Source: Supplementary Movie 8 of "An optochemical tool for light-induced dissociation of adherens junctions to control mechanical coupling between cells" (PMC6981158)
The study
The authors use a small molecule, Ha-pl-BG, designed to link two engineered junction proteins, a tailless E-cadherin (Halo tag) and a truncated α-catenin (SNAP tag). The linker is built to be cut by 350–405 nm light. The cells are human A431 epidermoid carcinoma cells lacking α-catenin and expressing both proteins (line inferred from the companion migration movies).

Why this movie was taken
It is the traction force microscopy part of the work. Cells treated with Ha-pl-BG were grown in a confinement on a soft, collagen-coated polyacrylamide gel (200 Pa) containing fluorescent beads. The confinement was removed about 1 h before imaging. A single panel shows phase contrast overlaid with a traction heat map calculated from bead displacement; blue is probably low and red high, but no colour scale is printed. White arrows are presumably traction vectors. The cell-free side is on the right. The clock runs from -02:00 h to 02:10 h, about 5 min per frame; zero is presumably the 405 nm laser exposure. The exact area exposed is not marked. No scale bar.

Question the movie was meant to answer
How do the sheet and its traction forces behave before and after the light exposure?

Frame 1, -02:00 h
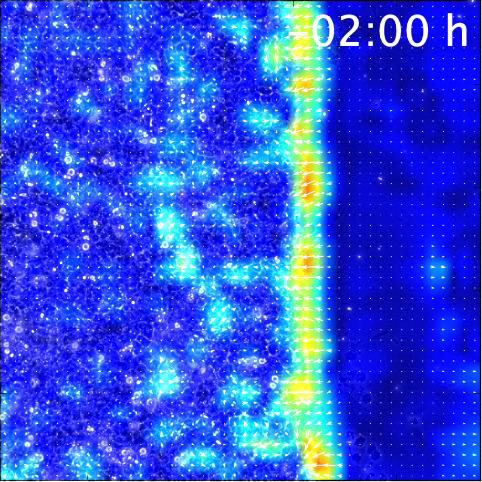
This is an epithelial sheet whose cell-cell junctions depend on a chemical bridge. Normally, α-catenin connects the E-cadherin complex to actin, so myosin-driven tension can pass between cells. These A431 cells lack α-catenin; Ha-pl-BG should instead join tailless E-cadherin to the truncated, presumably actin-binding α-catenin. Separately, cells grip the collagen, most likely through integrins, and pull on the gel. The experiment asks what happens to advance and traction when light cuts the bridge while leaving those matrix adhesions in place.

Two hours before the presumed exposure, with the linker intact, the sheet is cohesive and its margin is still nearly straight, as the confinement left it about an hour earlier. The margin cells pull hardest: traction forms an almost continuous band along the free edge, with stronger foci where adhesion or contractility is probably concentrated. The arrows there point mostly back into the sheet, as expected if cells grip the gel ahead and haul it rearward. Interior traction is weaker, patchy and variably oriented, so much of it probably balances locally. The edge's one-sided pull must be balanced elsewhere, plausibly by tension through the linked junctions, but this map does not measure junctional stress. Faint signal over the cell-free gel indicates the measurement background.

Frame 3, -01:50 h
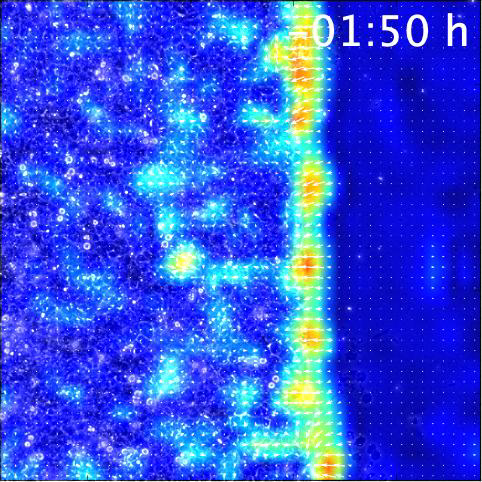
The margin cells are redistributing their pull along the edge while the sheet holds together and barely advances. Over ten minutes the marginal traction becomes more uneven: several foci strengthen, especially in the upper part of the edge, while a stretch between two of them weakens. Arrows at the foci still point mainly back into the sheet, so the cells keep the same polarity. Minutes is a plausible timescale for integrin adhesions and actomyosin to strengthen or relax locally, so small groups of edge cells are probably building up and releasing load out of step. Only the lowest part of the margin, with its strong focus, seems to shift slightly outward, which may be early protrusion.

Behind the margin, one interior patch strengthens steadily across the interval while others fade, showing that follower cells also pull on the gel. All this precedes the presumed exposure, so it is baseline fluctuation in the linked sheet, against which any later change must be judged.

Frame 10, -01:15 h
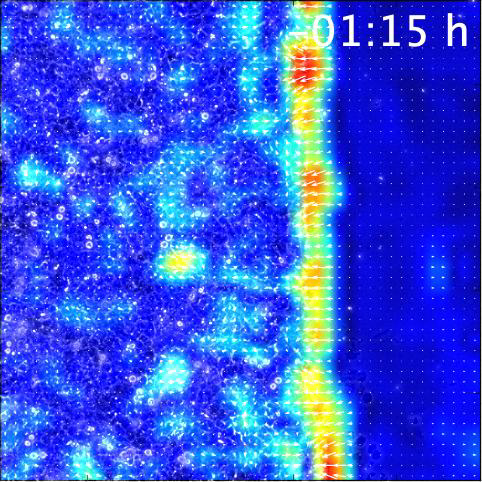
The linked sheet has begun a slow, cohesive advance, and its margin cells pull harder as they go. Over 35 minutes most of the margin creeps onto free gel, and the traction band moves with it, still continuous, pulling mainly back into the sheet and stronger along most of its length. Edge cells are therefore probably forming new integrin grips ahead and releasing older ones behind while their contractility or adhesion builds up, as could follow recent release from confinement. The gain in ground is small and no cell breaks away. Margin cells flattening and spreading could account for much of it, since little forward flow is evident deeper in the sheet.

Load along the edge keeps shifting. Two upper foci strengthen and stay strong, while two mid-edge foci wax and wane before blending into a smoother stretch. The lowest focus fades over about 15 minutes as its upper neighbour strengthens, then returns within five, so neighbouring groups seem to take turns bearing load. One interior patch persists at nearly the same site, probably held by a stably contractile group of followers, while weaker patches rearrange around it.

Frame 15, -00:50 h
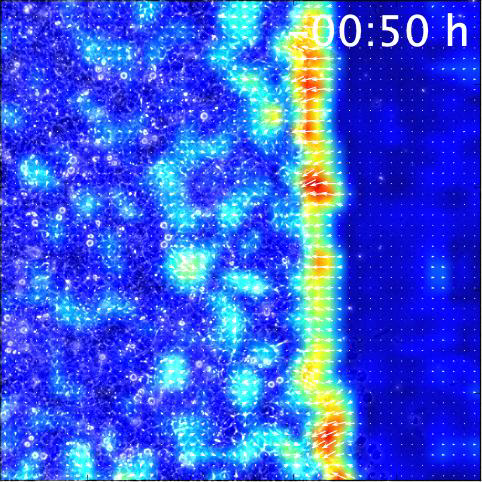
The linked sheet keeps advancing slowly while its margin cells concentrate their pull at a few sites. The clearest is a slight bulge in the upper half of the edge, where traction builds over about 15 minutes and then stays high, becoming more compact by -00:50. Arrows there still point into the sheet, but those on either side now tilt toward each other, so a small group of cells is probably contracting together behind its front grips. It may be an early leader-like group, though no finger has formed. The neighbouring edge just below carries less load, and foci above wax and wane within 5–10 minutes, consistent with adhesion and actomyosin turnover.

Follower cells also shift their load: a patch just behind the upper margin strengthens, while the prominent deeper patch weakens early and stays weaker. I earlier called that deeper group stably contractile; its site persists, but its force does not. All this still precedes the presumed exposure.

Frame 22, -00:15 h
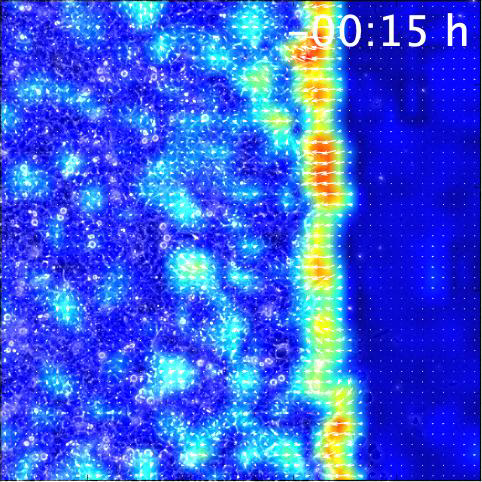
The linked sheet keeps creeping forward as one unit, and the margin cells at the upper bulge now share their pull along a longer stretch of edge. The compact focus there eases within about five minutes. A second focus then builds just above it, and by -00:25 the two largely merge into one strong segment, which briefly splits and rejoins. Its arrows now run nearly parallel into the sheet instead of tilting together, which weakens my suggestion of a small leader-like group; several neighbours probably pull side by side. Whether the linked junctions coordinate them cannot be read from traction alone.

Elsewhere the load keeps turning over: foci higher up flare and fade within 5–10 minutes, and the lowest focus weakens by about -00:40 and stays below its earlier peak. That stretch still advances, so local progress does not require peak traction. Follower cells maintain the deeper patch at its old site, while a patch below it broadens. Shortly before the presumed exposure, the baseline is therefore slow cohesive advance with a continuous but fluctuating traction band.

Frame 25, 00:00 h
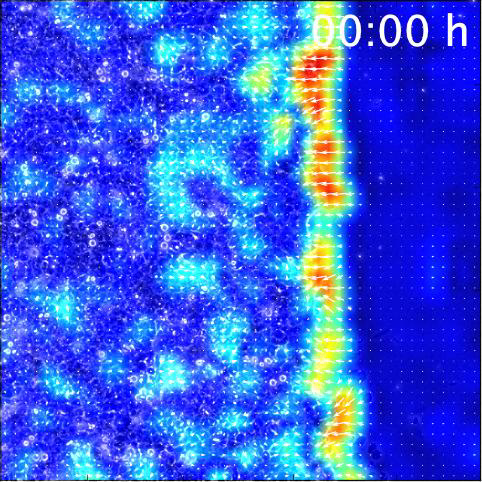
The linked sheet reaches the presumed exposure intact, with its margin cells carrying more load along the upper edge while it creeps forward no faster than before. Cells above the bulge raise their traction sharply by -00:10, then hold it, so two strong segments now lie side by side. The bulge segment peaks over the same minutes and eases slightly by 00:00, while the short stretch below it weakens and the next mid-edge focus strengthens. Neighbouring cell groups are therefore still loading and unloading out of step, probably by adhesion and actomyosin turnover. The pull remains mostly back into the sheet, though it tilts along the edge in the lowest segment.

Followers rearrange too: the deeper patch weakens, while an arc of moderate traction broadens above it.

These shifts began before zero, so linker cleavage need not explain them. The cells also keep the low-contrast, closely packed look that they have had throughout, so nothing suggests that light has yet loosened the sheet. This frame serves as the last reference state.

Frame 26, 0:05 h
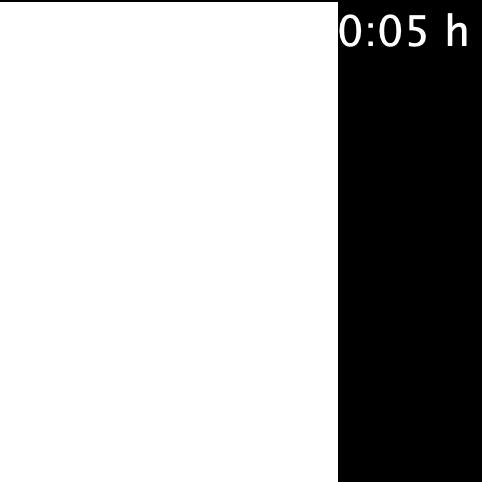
The sheet is being exposed to light around now, but its response is hidden: a blank area on black replaces the cells and the traction map. The study's other movies use the same graphic for the area scanned by the 405 nm laser, so the blank area almost certainly marks it here. It covers every follower in view and ends just inside the free margin, so a thin strip of outermost cells, widest at the bulge and the lowest stretch, may have been partly or wholly spared. It also makes 00:00 h the last state before exposure.

Underneath, the light should cut Ha-pl-BG and free the truncated α-catenin from E-cadherin. In the companion junction movie, tagged α-catenin dims at a scanned junction within about a minute, so cleavage is probably quick. Cadherins on neighbouring cells could still bind each other, but without their engineered link to actin, while integrin grips on collagen should initially remain. Whether cohesion or edge traction changed cannot be read here. The next traction map must be compared with 00:00 h and with the 5–10 minute baseline fluctuations.

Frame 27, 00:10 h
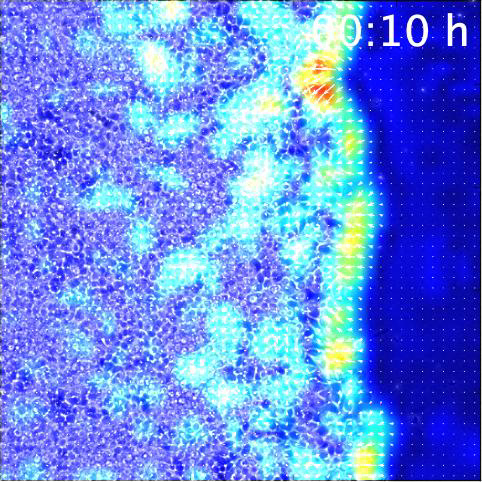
The sheet has loosened and its margin cells have lost much of their pull by the first map after exposure. Cells throughout the sheet now show bright outlines instead of their closely packed, low-contrast look. Companion movies show the same switch confined to laser-scanned areas, where it reverses linker-induced compaction, so it probably reports junctions letting go here too. At the margin, stretches above the middle of the map's range shrink from about nine-tenths of the edge to little more than half. The bulge and lowest stretches unload most; the short, weak stretch below the bulge now pulls somewhat more, and the recessed upper edge keeps the strongest, partly oblique focus. The band is still continuous and points mainly inward, while followers just behind keep broad, moderate patches.

This drop spans most of the edge, unlike baseline turnover. With cadherin uncoupled from actin, edge cells may no longer pull against their followers.

The front has also moved about as far as in the previous two hours. In a companion movie it jumps similarly outside the scanned square, so scanning may have taken longer than the clock shows; the advance is not clearly a light effect.

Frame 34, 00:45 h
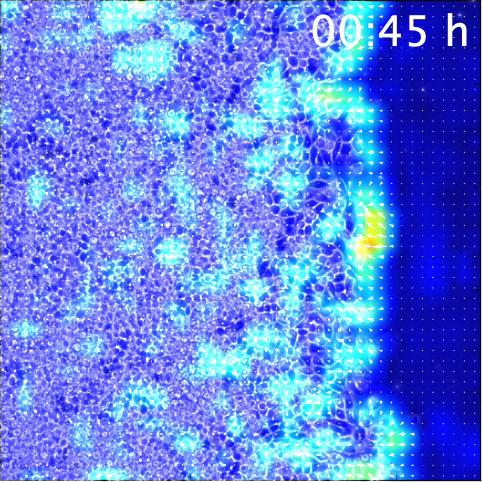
The sheet keeps losing edge traction while its front spreads, extending the drop already present in the first map after exposure. The strong upper focus falls within about 15 minutes and stays low, and the margin's band breaks into weaker segments. The former bulge segment, among the strongest before exposure, is now a persistent low stretch. Only the group just below it still pulls strongly inward, fluctuating as it does. Stretches above mid-range shrink to about an eighth of the edge. Followers' broad patches behind the edge also shrink and break up. This lasts longer and reaches further than the 5–10 minute baseline flicker, so ordinary turnover is an unlikely explanation.

Just behind the margin, cells become larger and flatter in low-traction areas, and the edge advances at nearly twice its pre-exposure pace, most clearly at its lowest stretch. With cadherin uncoupled from actin, neighbours could probably spread more independently and sustain less one-sided pull. The sheet nevertheless stays continuous and no cell breaks away, so coupling may not be lost everywhere. Light stress or continued spreading after release could also contribute.

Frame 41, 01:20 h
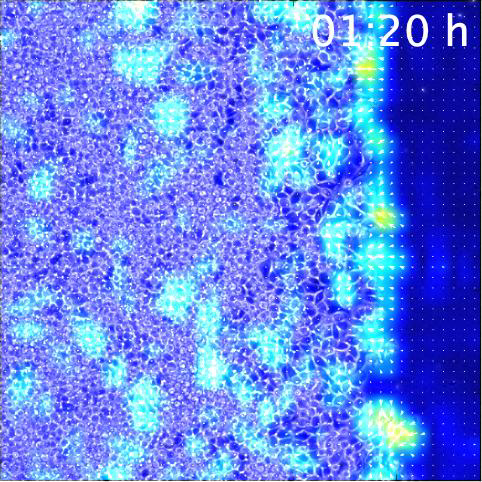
The sheet's edge traction has levelled off at a low value and is being redistributed, as the front keeps advancing without breaking apart. The group just below the former bulge unloads over about 25 minutes: its large focus shrinks and splits, leaving a small one by 01:20. Meanwhile, cells higher on the margin build a strong focus by 01:10–01:15 that then eases, and the lowest protruding group strengthens. Edge cells therefore still grip the collagen and contract, mostly pulling inward, but in smaller groups.

Followers near the margin go on weakening overall, while the remaining pull gathers into more compact, separate patches, several deep in the sheet. Such islands would fit shorter-range coupling after linker cleavage, though local contractility or adhesion could also produce them, and patches were present before exposure. Behind the upper margin, flattened cells persist and some become elongated obliquely between two traction regions, perhaps stretched or shearing past neighbours. Continued cohesion leaves incomplete cleavage or other contacts possible.

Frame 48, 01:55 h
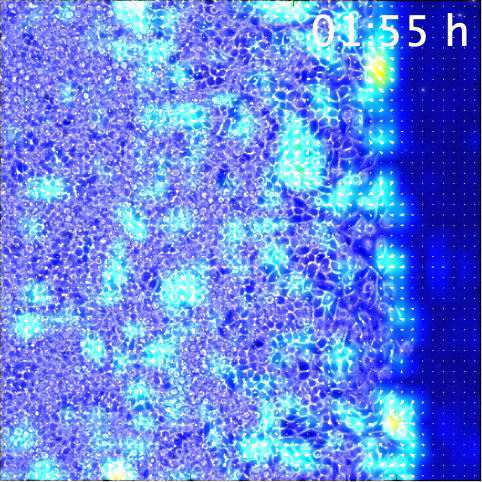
The margin cells now pull as separate groups, as what remains of the edge band breaks into islands with wider low-traction gaps. The last focus just below the former bulge disappears within about ten minutes, and the mid-edge segment below it dims and shrinks unevenly. The upper focus eases and then rebuilds, while the lowest group weakens by about 01:40 and regains a compact focus, so the cells can clearly still grip collagen and contract. Inward pull persists, but over shorter stretches of edge.

The front advances even where traction is weak, and the zone of large, flattened cells widens behind its middle and lower parts, with some cells elongated along the margin. Followers gather a large patch behind the upper front that shifts slightly forward. Spreading with little one-sided pull fits weakened cadherin-actin coupling, which would let neighbours move and contract more independently. Continued release from confinement or light stress could contribute, since junctional tension is not measured. The sheet remains continuous, so some adhesion persists.

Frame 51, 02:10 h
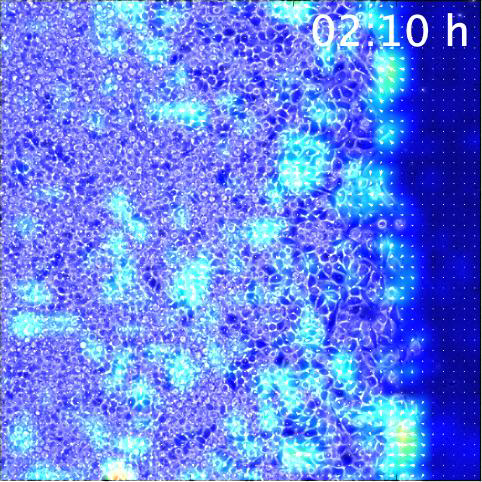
The sheet ends the movie still advancing as one layer, with its margin cells pulling in separate islands. The upper focus eases after 02:00 and the mid-edge segment fades, while the lowest group peaks near 02:00 and then eases only partly, its pull carried outward with the front. Between them, rounded cells sit at or just beyond the low-traction margin. They may be weakly spread, dividing or loosening from neighbours; none clearly detaches.

Followers keep the large patch behind the upper front, and another builds behind the lower middle edge by 02:10. Near it, a thin dark spindle aligned with the margin appears, either a stretched cell or a small gap between cells.

Overall, the edge goes from a strong, nearly continuous traction band before exposure to an abrupt partial loss in the first map afterward, a further decline over about 40 minutes, and then lasting patchy pull behind a broadening spread zone. That fits cut cadherin-actin links ending force sharing between edge cells and followers while integrin grips and contractility survive. Ongoing release from confinement and possible light stress keep this an inference, since no unexposed sheet's traction is shown.

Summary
Ha-pl-BG should join E-cadherin to α-catenin, and so to actin, letting neighbouring cells share tension while matrix adhesions grip the collagen. From -02:00 to 00:00 h, the linked sheet creeps forward cohesively. Its margin cells build up a nearly continuous traction band, strengthening over the first hour and pointing mostly back into the sheet, with foci that load and unload over 5–10 minutes; followers pull in weaker patches.

At 0:05 h a graphic marks the scanned area, covering all but a thin strip of the outermost margin. The first map afterward, 00:10 h, already shows a changed sheet: cells lose their compact look across the field, and strong edge traction shrinks from about nine-tenths of the margin to little more than half. By 00:45 h about an eighth remains strong, and by 01:55–02:10 h margin cells pull in separate islands. The front advances farther, flattened cells spread behind it, and followers keep compact contractile patches. Grip and contractility survive and the sheet remains one layer, so loss of force sharing through cut junction links is a plausible explanation.

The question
The movie answers the descriptive part well. Before exposure (-02:00, -00:50, 00:00 h) the sheet advances slowly behind a strong, inward-pulling edge. After it (00:10, 00:45, 02:10 h) edge traction is lower, falls further for about 40 minutes and stays low and patchy, while the front moves at nearly twice its earlier pace until about 01:20 h.

The cause is supported but not proved. Companion movies show the same loss of compact appearance mainly inside laser-scanned areas, and junctions built with a photostable linker are reported to survive 350 nm light, so linker cleavage is more likely than light damage or refocusing alone. However, junctional stress is not measured and no unexposed sheet's traction is shown. The jump of the front between 00:00 and 00:10 h is not clear evidence: in a companion movie it also occurs outside the scanned square, so scanning may have taken longer than the clock shows. In MDCK sheets, HGF lowered intercellular tension with no apparent effect on traction (PMC5379206), so weaker junctions need not always mean weaker traction.

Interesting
First, the middle of the margin advances while pulling weakly. Protrusive spreading, or crowded followers relieving compression, may move it more than edge traction does. I am confident of the mismatch, not the cause. Track cells and density alongside traction, and inhibit Arp2/3 or myosin separately.

Second, edge traction falls in two steps: an abrupt partial loss by 00:10 h, then a decline to about 00:45 h. The first may be lost junctional coupling and the second slow actomyosin and adhesion remodelling; spared outermost cells or residual linkers could also hold load. The sequence is clear on the printed clock, its origin is not. Image tagged α-catenin and traction together from the first seconds, with light-only and photostable-linker controls.

Third, followers form compact traction islands, including a large patch behind the upper front after 01:20 h. These could be local contractile groups or sites of strong adhesion. Their presence is clear, but similar patches precede exposure, so a link to cleavage is weak. Image myosin and focal adhesions, and test whether each island's forces balance locally.

